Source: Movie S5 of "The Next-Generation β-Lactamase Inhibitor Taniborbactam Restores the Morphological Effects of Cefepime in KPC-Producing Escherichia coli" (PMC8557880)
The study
The authors use time-lapse microscopy of living bacteria to examine how the β-lactam cefepime, alone or with the β-lactamase inhibitor taniborbactam, affects E. coli CDC-0001, a strain making the KPC-3 carbapenemase, which hydrolyses cefepime. Cefepime binds penicillin-binding proteins, mainly PBP3, which is needed for septal cell wall synthesis.

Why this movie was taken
It is a low-magnification field used to score many single cells for statistical analysis. Cells were treated with cefepime at 1× MIC (4 µg/ml) plus 4 µg/ml taniborbactam under a nutrient agarose pad containing the same drugs, at room temperature. Label-free phase microscopy, 40× objective; there is no fluorescent marker. One panel; one image every 3 min; the printed clock (h:min) runs from 00:00 to 07:45. No scale bar. No untreated control is in this file.

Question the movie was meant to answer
How do the size, shape and appearance of individual cells change over time under the combination, how uniform is this across the population, and what becomes of the cells?

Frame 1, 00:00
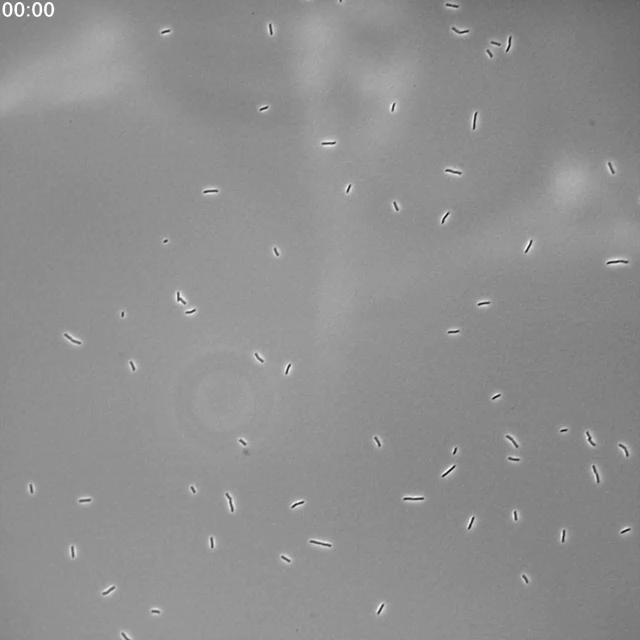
Each of these *E. coli* rods is enclosed by a thin peptidoglycan wall that holds its shape against turgor. Normally two machineries share wall synthesis: the elongation complex, with PBP2, inserts new material along the sides, while the divisome, organised by FtsZ and using PBP3, builds the septum that splits the cell. Cefepime acylates PBPs, chiefly PBP3, but this strain's KPC-3, in the periplasm, would normally hydrolyse the drug before it reached them. Taniborbactam should disable KPC-3, so the experiment asks whether cefepime at only 1× MIC then reaches its targets, and what each cell does. If PBP3 alone is blocked, cells should lengthen without dividing; wider inhibition should also bring bulging or lysis.

At clock zero the population still looks like an ordinary growing culture. Several dozen well-separated cells are slim and evenly phase-dark, which indicates intact envelopes and dense cytoplasm, and none shows an obvious bulge or ghost. Their lengths differ severalfold, as expected when cells are at different cell-cycle stages. Some of the longest are kinked or notched in the middle, so they are probably late dividers or unseparated sisters. These cells may have septa already under way when the drug acts, which could make their early response differ from that of the short newborns.

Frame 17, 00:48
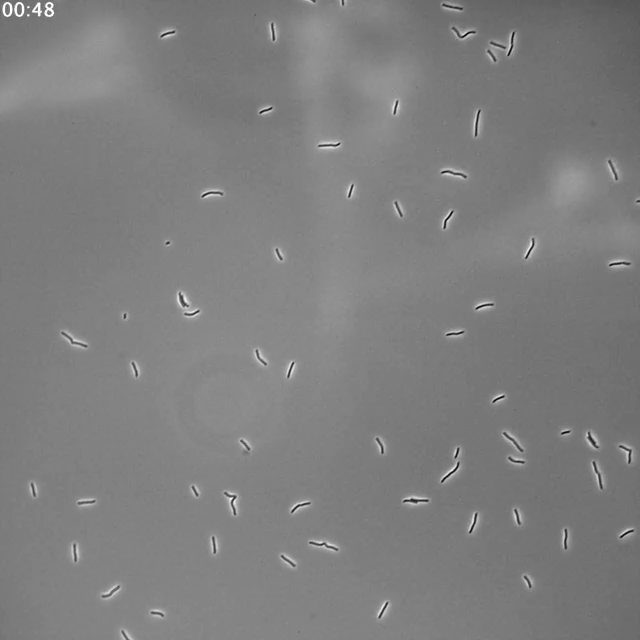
The cells keep growing along their length, so the elongation machinery still works and cefepime has not stopped wall synthesis overall. Most single rods are roughly 60% longer than at the start, through gradual extension at nearly unchanged width. They remain phase-dark, with no clear bulges or ghosts, so PBP2-dependent shape control and envelope integrity appear to hold.

The notched long cells support the earlier guess that they were late dividers or unseparated sisters. By about 24-39 minutes, several hinge sharply at the middle, or their halves slip past each other as each grows. Probably these septa were largely built before enough PBP3 was blocked, leaving amidases to split them.

Short rods lengthen without an evident new constriction, as PBP3 inhibition predicts, but at room temperature many may simply not be due to divide yet. Growth is not universal: two very short cells and one long rod barely lengthen, and may have been dormant or damaged beforehand.

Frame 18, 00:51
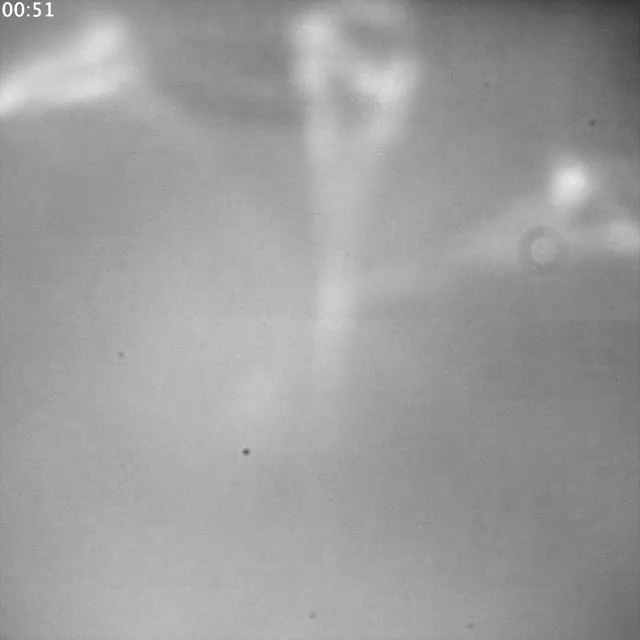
The bacteria almost certainly did not change abruptly here. Every rod vanishes within one 3-minute step, while out-of-focus features elsewhere in the light path become sharper, so the focal plane has most likely left the cell layer and this frame says nothing about cell state.

Mass lysis is a poor explanation. β-lactam killing depends on each cell's own growth and wall damage, so it normally spreads unevenly through a population and often leaves pale ghosts or debris. Here growing rods and the few barely growing ones disappear together without remnants, although none showed an obvious bulge or loss of density at 48 minutes.

At the earlier pace, roughly 60% longer over 48 minutes, a cell would add only about 3% of its length in this interval. The cells are therefore probably still elongating slowly, but only a refocused frame showing the same rods in place can confirm that.

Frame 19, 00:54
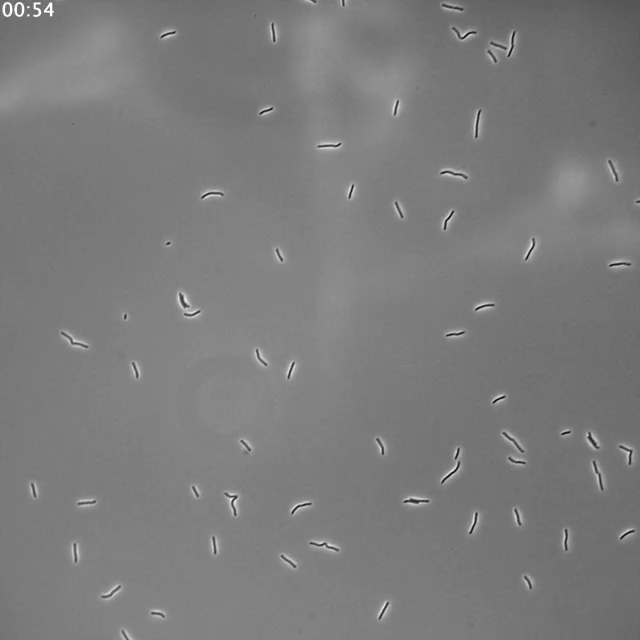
The population is intact, which confirms that the cells left focus at 51 minutes and did not lyse. Several dozen rods are back, slim and evenly phase-dark, with no clear ghosts or bulges. Lysed cells could not regain dense cytoplasm and a rod-shaped wall in three minutes, so their envelopes must have held turgor throughout the gap.

The range of cell states also persists. Sharply hinged pairs and sisters lying partly side by side remain, as expected if late septa were completed and the daughters kept pushing past each other as they grew. Many single rods show no evident constriction, and the two very short cells are still short. Growth since 48 minutes should be only about 5%, too little to judge reliably across a refocus. Nearly an hour in, the cells still fit continued side-wall synthesis with probable PBP3 inhibition, but blocked division is unproven until rods grow well beyond their normal division length.

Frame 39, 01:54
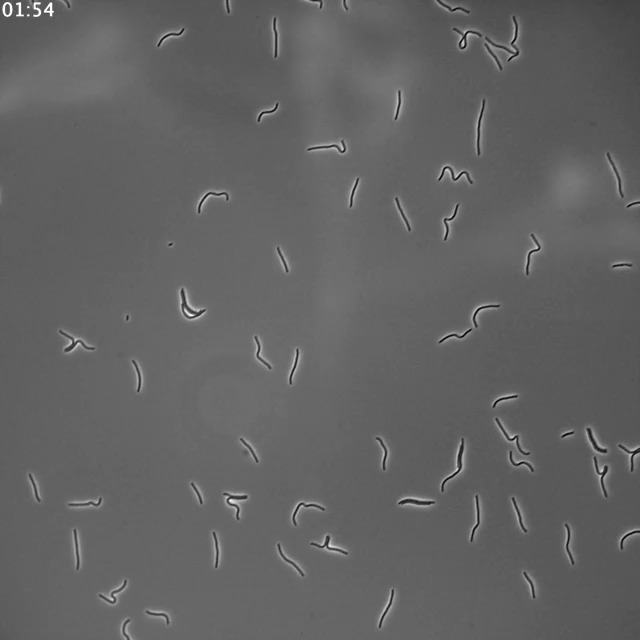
The rods are now becoming filaments: they keep building side wall but do not divide. Many straight single rods roughly doubled in length over this hour, at nearly constant width, so they are now about three and a half times their starting length. No new split is evident along them. That is well beyond one ordinary division cycle, making blocked septation through PBP3 much more convincing, although the movie has no untreated control.

Elongation also ran somewhat faster than in the first 48 minutes, perhaps because the cells had adapted to the pad. PBP2-dependent growth therefore still appears largely spared, and the dense, ghost-free cells show that their walls still hold turgor.

Hinged pairs fold further and side-by-side filaments extend together. Some of these pairs came from one notched rod, while others are neighbours that began apart and have grown into contact. Other rods curve into hooks or waves, probably as growth against pad friction buckles them. The two tiny cells and one longer rod still do not lengthen, and one short rod grows at roughly half the usual pace, so slow or absent growth may limit drug damage there.

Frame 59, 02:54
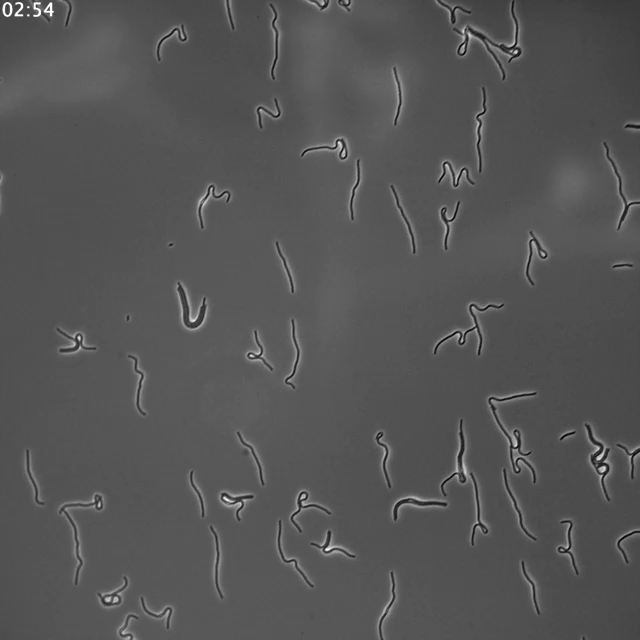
The filaments have kept growing by dispersed side-wall synthesis with no new division evident. Most straight rods have again roughly doubled in length this hour and are now about seven times their starting length. Two similar doublings in a row suggest roughly exponential growth, with the elongation machinery scaling with cell length. Blocked septation is now hard to doubt, and PBP3 remains its most likely cause.

The bending supports the friction guess: in many curved cells the ends move little while kinks in the middle close into hairpins or complete loops. Newly inserted wall all along the cylinder probably lengthens it faster than the pad lets the ends slide, so it buckles where already bent.

Single filaments stay near their original width and phase-dark, without clear bulges or ghosts. The thick U-shaped and bent bodies are bundles of parallel filaments, not swelling: some hold the two sisters of a notched rod, others include a neighbour that began apart and grew alongside. The two tiny cells and the longer nongrowing rod stay essentially unchanged. One short rod adds only about a third of its length, so it filaments slowly while the true nongrowers escape filamentation.

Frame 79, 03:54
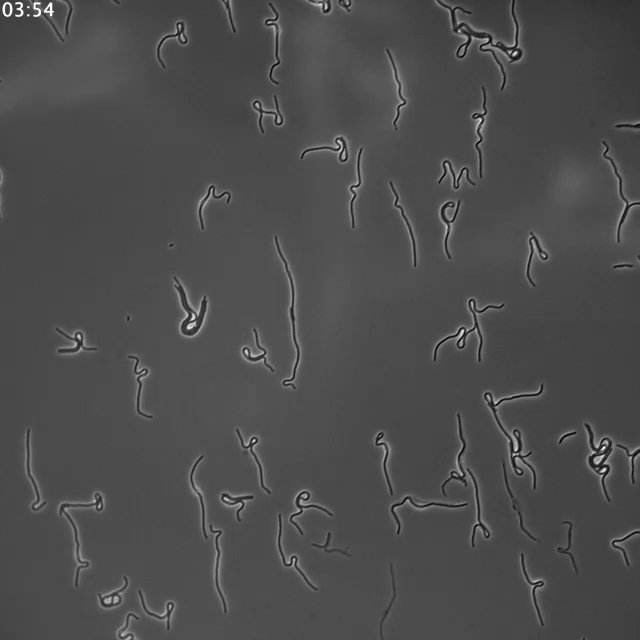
The first filaments are now dying by lysis, while elongation slows in most of the others. In one side-by-side pair, which began as two separate rods, one filament swells into a dark bulge at 03:15. The bulge persists to 03:24 and is gone by 03:27, leaving a slim dense filament and pale remains, so the neighbour probably burst. A single kinked filament is dense at 03:39 and pale at 03:42, with a frayed thickening mid-length that appears only as it pales. Another pales along its length by 03:45, a looped one fades over about 25 minutes, and by 03:54 one sister of a folded pair is reduced to a faint arc beside the surviving sister. Their paleness indicates lost cytoplasm, while the persisting outline suggests that much of the wall remains. Wall weakness at a blocked division site could explain the mid-length damage, but FtsZ is not visible here. In other E. coli treated with PBP3-binding drugs, filaments also bulge and then lyse (PMC7082316).

Growth no longer doubles each hour: many straight filaments add only about a quarter to two-thirds, and several bent ones barely change. Wider PBP inhibition, envelope stress or local nutrient limitation could contribute. Loss occurs cell by cell, even between sisters, so individual wall damage probably sets the timing. The tiny nongrowing cells remain dense.

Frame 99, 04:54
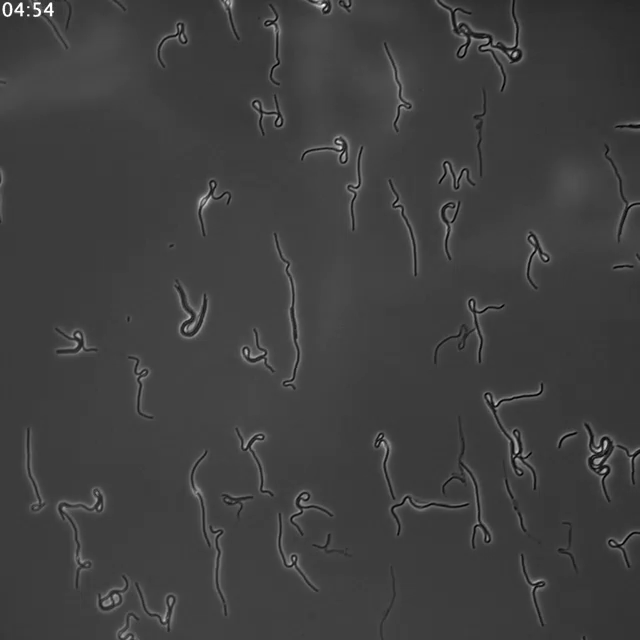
Elongation has nearly stalled while filaments continue to lyse one by one. The straight filaments still growing add roughly 10-15% this hour, mostly sliding their ends outward or tightening an existing kink, and many bent ones hardly change. Side-wall synthesis is therefore failing or being held back, perhaps by wider PBP inhibition, metabolic stress or nutrient limits. The one slow-growing short rod adds about the same length as in earlier hours, which argues against a complete lack of nutrients on the pad.

At least four more filaments lose their density. The survivor of the pair that burst earlier pales within one 3-minute step at 04:15, and a looped cell does so at 04:54, as expected if a local wall breach releases turgor and cytoplasm from one undivided compartment. Other losses are slower: a kinked filament fades over about 20 minutes to 04:21, with a thickened patch midway that may mark its weak point, and a folded pair dims gradually through much of the hour. These may be slow leaks. The ghosts keep much of their outline, so much of the sacculus survives. A dense filament crossing a newly pale one stays dark, again pointing to cell-by-cell failure.

Most filaments remain dense, though density alone does not prove viability. The tiny nongrowing cells are unchanged.

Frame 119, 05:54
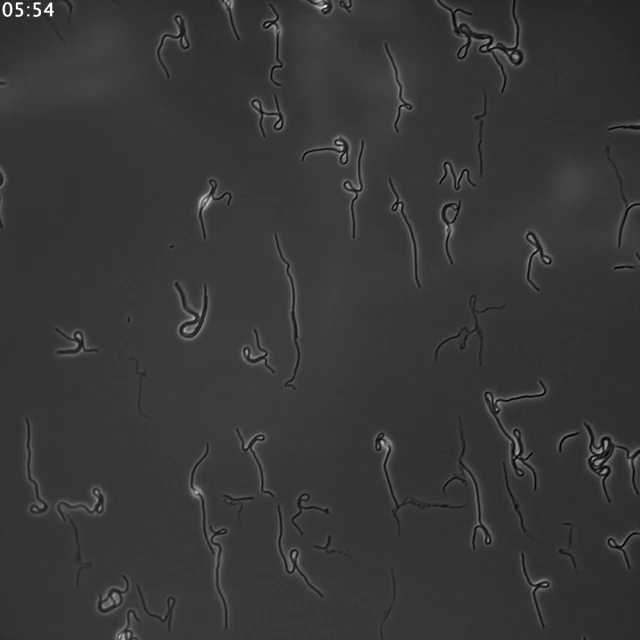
Lysis is now the main change, while the surviving filaments elongate only slightly. At least six more filaments pale this hour, compared with at least four in the previous one. Three well-separated cells lose density between 05:33 and 05:45, each within a single 3-minute step and over most of its length, which fits rapid loss of turgor and cytoplasm after a local wall breach. One of them draws back at its end as it pales, as a stretched sacculus should when turgor is lost. Each had stayed dense beforehand without an obvious large bulge, so visible swelling is not a necessary warning. One ghost keeps a thickened, ragged kink that may mark its weak point. It is the remaining sister of a folded pair whose other sister was lost almost two hours earlier, so sisters die independently.

Not every loss is abrupt: one filament dims steadily from about 04:20 until it is a ghost near 05:50, more like a slow leak. Several figures now look half pale, including a hinge whose lower arm goes at 05:51 and two Y shapes. Their arms were separate rods at the start and grew into contact, so one cell has died and its neighbour has not.

Many straight survivors gain about 5-10%, the slow-growing short rod a little more, whereas others have stopped. Most filaments are still dense, and the tiny nongrowing cells are unchanged, again consistent with growth-dependent wall damage.

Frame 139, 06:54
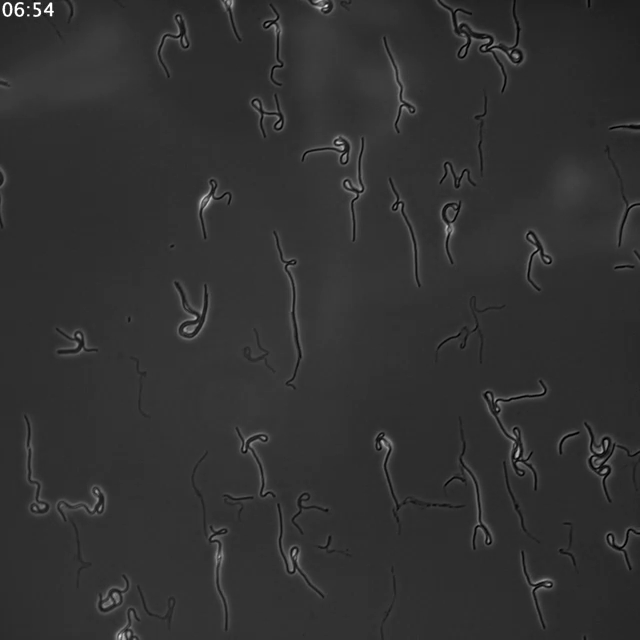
Lysis continues one filament at a time, and the surviving walls elongate only slightly. At least three more cells lose density abruptly this hour, and a near-straight filament begins to dim slowly. One filament carried a small phase-bright spot at its mid-length kink at 05:54 and was pale along its whole length by 05:57. That spot may have been a local envelope defect, such as a bleb or a pocket where membrane pulled from the wall. A looped cell stayed dense through 06:42 and was a ghost by 06:45, with its shape kept and no obvious warning.

Bulging also returns. In a pair that began as one hinged rod, a large dark swelling appears at the junction at 06:00, lasts to 06:42 and is gone by 06:45. One filament is then a ghost while the other stays dense. The swelling probably was cytoplasm pushed out through a wall gap but held by membrane for some 40 minutes before bursting, so the delay between breach and lysis varies widely.

Bright regions do not fix the time of death, though: several other filaments carry them and remain dense all hour.

Some straight survivors push their ends out by a few percent. Two filaments meeting end to end overlap further, and the upper one folds a kink into a small loop, so some side-wall insertion persists under friction. Others are static. Most filaments are still dense, and the tiny nongrowing cells are unchanged; neither state proves viability.

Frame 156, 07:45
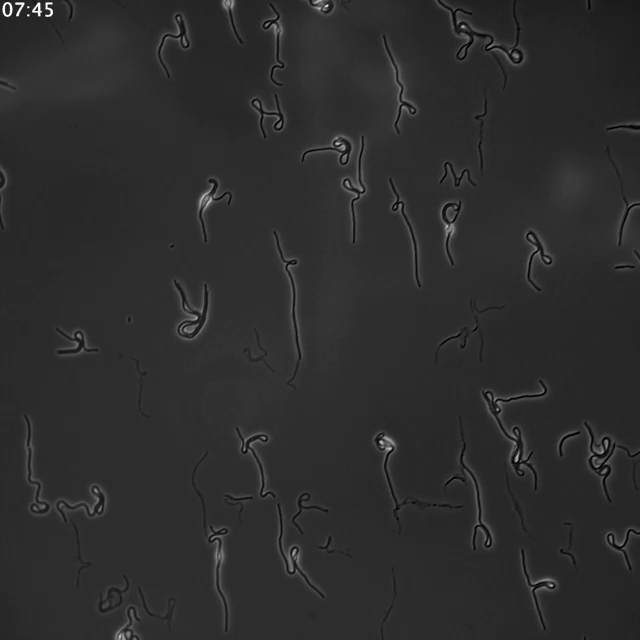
Filaments are still lysing singly while growth has almost stopped. At least three more cells lose density. One looped filament stays dense through 07:36 and is pale along its whole outline by 07:39, again as if a local breach drained a shared cytoplasm. In a tangled group, one arm pales between 07:27 and 07:30; it began as a separate rod, so its neighbours in the tangle stay dense. Other losses are gradual: a near-straight filament with a ragged mid-length spot finishes a fade that began more than an hour ago, and the lower of two filaments lying end to end dims until only its exposed tail shows as a ghost. Its upper partner, sliding over it, stays dense. Another filament brightens at its curled end yet remains dense, perhaps from local envelope damage.

Survivors' ends advance a few percent at most, and no new division is evident, so side-wall growth has nearly failed as well as septation. The slow-growing short rod is still lengthening and is now about six times its starting length. Over the whole movie, most growing cells filamented and then reached very different fates: some lysed at scattered times, abruptly or slowly, but most remain dense at the end. The tiny nongrowing cells never changed. Whether dense filaments or nongrowers could recover without drug is not tested here.

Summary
The *E. coli* rods lengthen by inserting side wall through the PBP2-containing elongation machinery and divide by building a septum with PBP3. Cefepime mainly acylates PBP3, while taniborbactam should protect it from KPC-3. At 00:00 the cells were slim, dense rods. By 00:54 they were longer, and some late dividers had hinged or slid apart, probably at septa already under way. From then to 02:54, most single rods roughly doubled in length each hour at nearly constant width without evident new division. They became filaments about seven times their starting length, many of them buckled into hooks and loops, probably by pad friction. Lysis began around 03:27 as growth slowed, and growth had almost stopped by 07:45. Filaments paled singly. Many did so within one 3-minute step, probably as local wall breaches released turgor and cytoplasm, but a few faded over tens of minutes to more than an hour. Large swellings preceded two losses, lasting about 10 and 40 minutes. Outlines survived, so much of the sacculus remained. A few cells barely grew and stayed dense.

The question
Under the combination, most cells filament without widening, many bend, and a subset then lyses. Filamentation is nearly uniform (00:00, 00:54, 02:54), but fate is not. By 07:45 roughly two-fifths of the starting rods have given rise to a pale filament by my rough count, at scattered times and often without visible bulging, while most remain dense but almost stalled. A small nongrowing minority does not filament.

The movie answers size, shape and heterogeneity clearly, but final outcome only partly, because density does not prove viability and there is no washout. The 00:51 frame is out of focus and uninformative. This file alone cannot show taniborbactam's contribution. In the companion movies at 4 µg/ml, cells on taniborbactam alone keep dividing, and cells on cefepime alone lengthen at first but then divide and fill the field by 08:00, so lasting filamentation and lysis at this dose need both. PBP3 inhibition is still inferred from shape.

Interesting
First, sisters from one notched rod can die far apart: in one folded pair the first is lost around 03:51 and the second at 05:39, and in another one bursts at 06:45 while its partner stays dense. Early septa probably closed before inhibition, making separate compartments. Several half-pale hinges and Y shapes are not evidence for this, because their arms began as separate rods. I am confident of the unequal fates, less of when the septa closed. A membrane dye, with photobleaching of cytoplasmic GFP across hinges, would test this.

Second, growth slows across most filaments after about 03:00, whereas lysis is scattered over hours. Exhausted nutrients are an unlikely full explanation: one slow-growing rod keeps lengthening to the end, and companion cells on taniborbactam alone expand until 08:00, though on another pad. Accumulating wall or metabolic damage may stall the filaments, with death set by individual breaches. The slowing is clear, but its cause is uncertain. Fresh drug medium in a flow chamber, with a fluorescent D-amino acid to report wall synthesis, could separate these.

Third, two tiny bodies and one longer rod that never grew stay dense throughout. They may be dormant and therefore drug-tolerant, or already dead, and the tiny ones could be minicells or debris. I am confident they did not grow, but not that they live. Drug washout with viability and DNA dyes, plus imaging before treatment, would distinguish these.

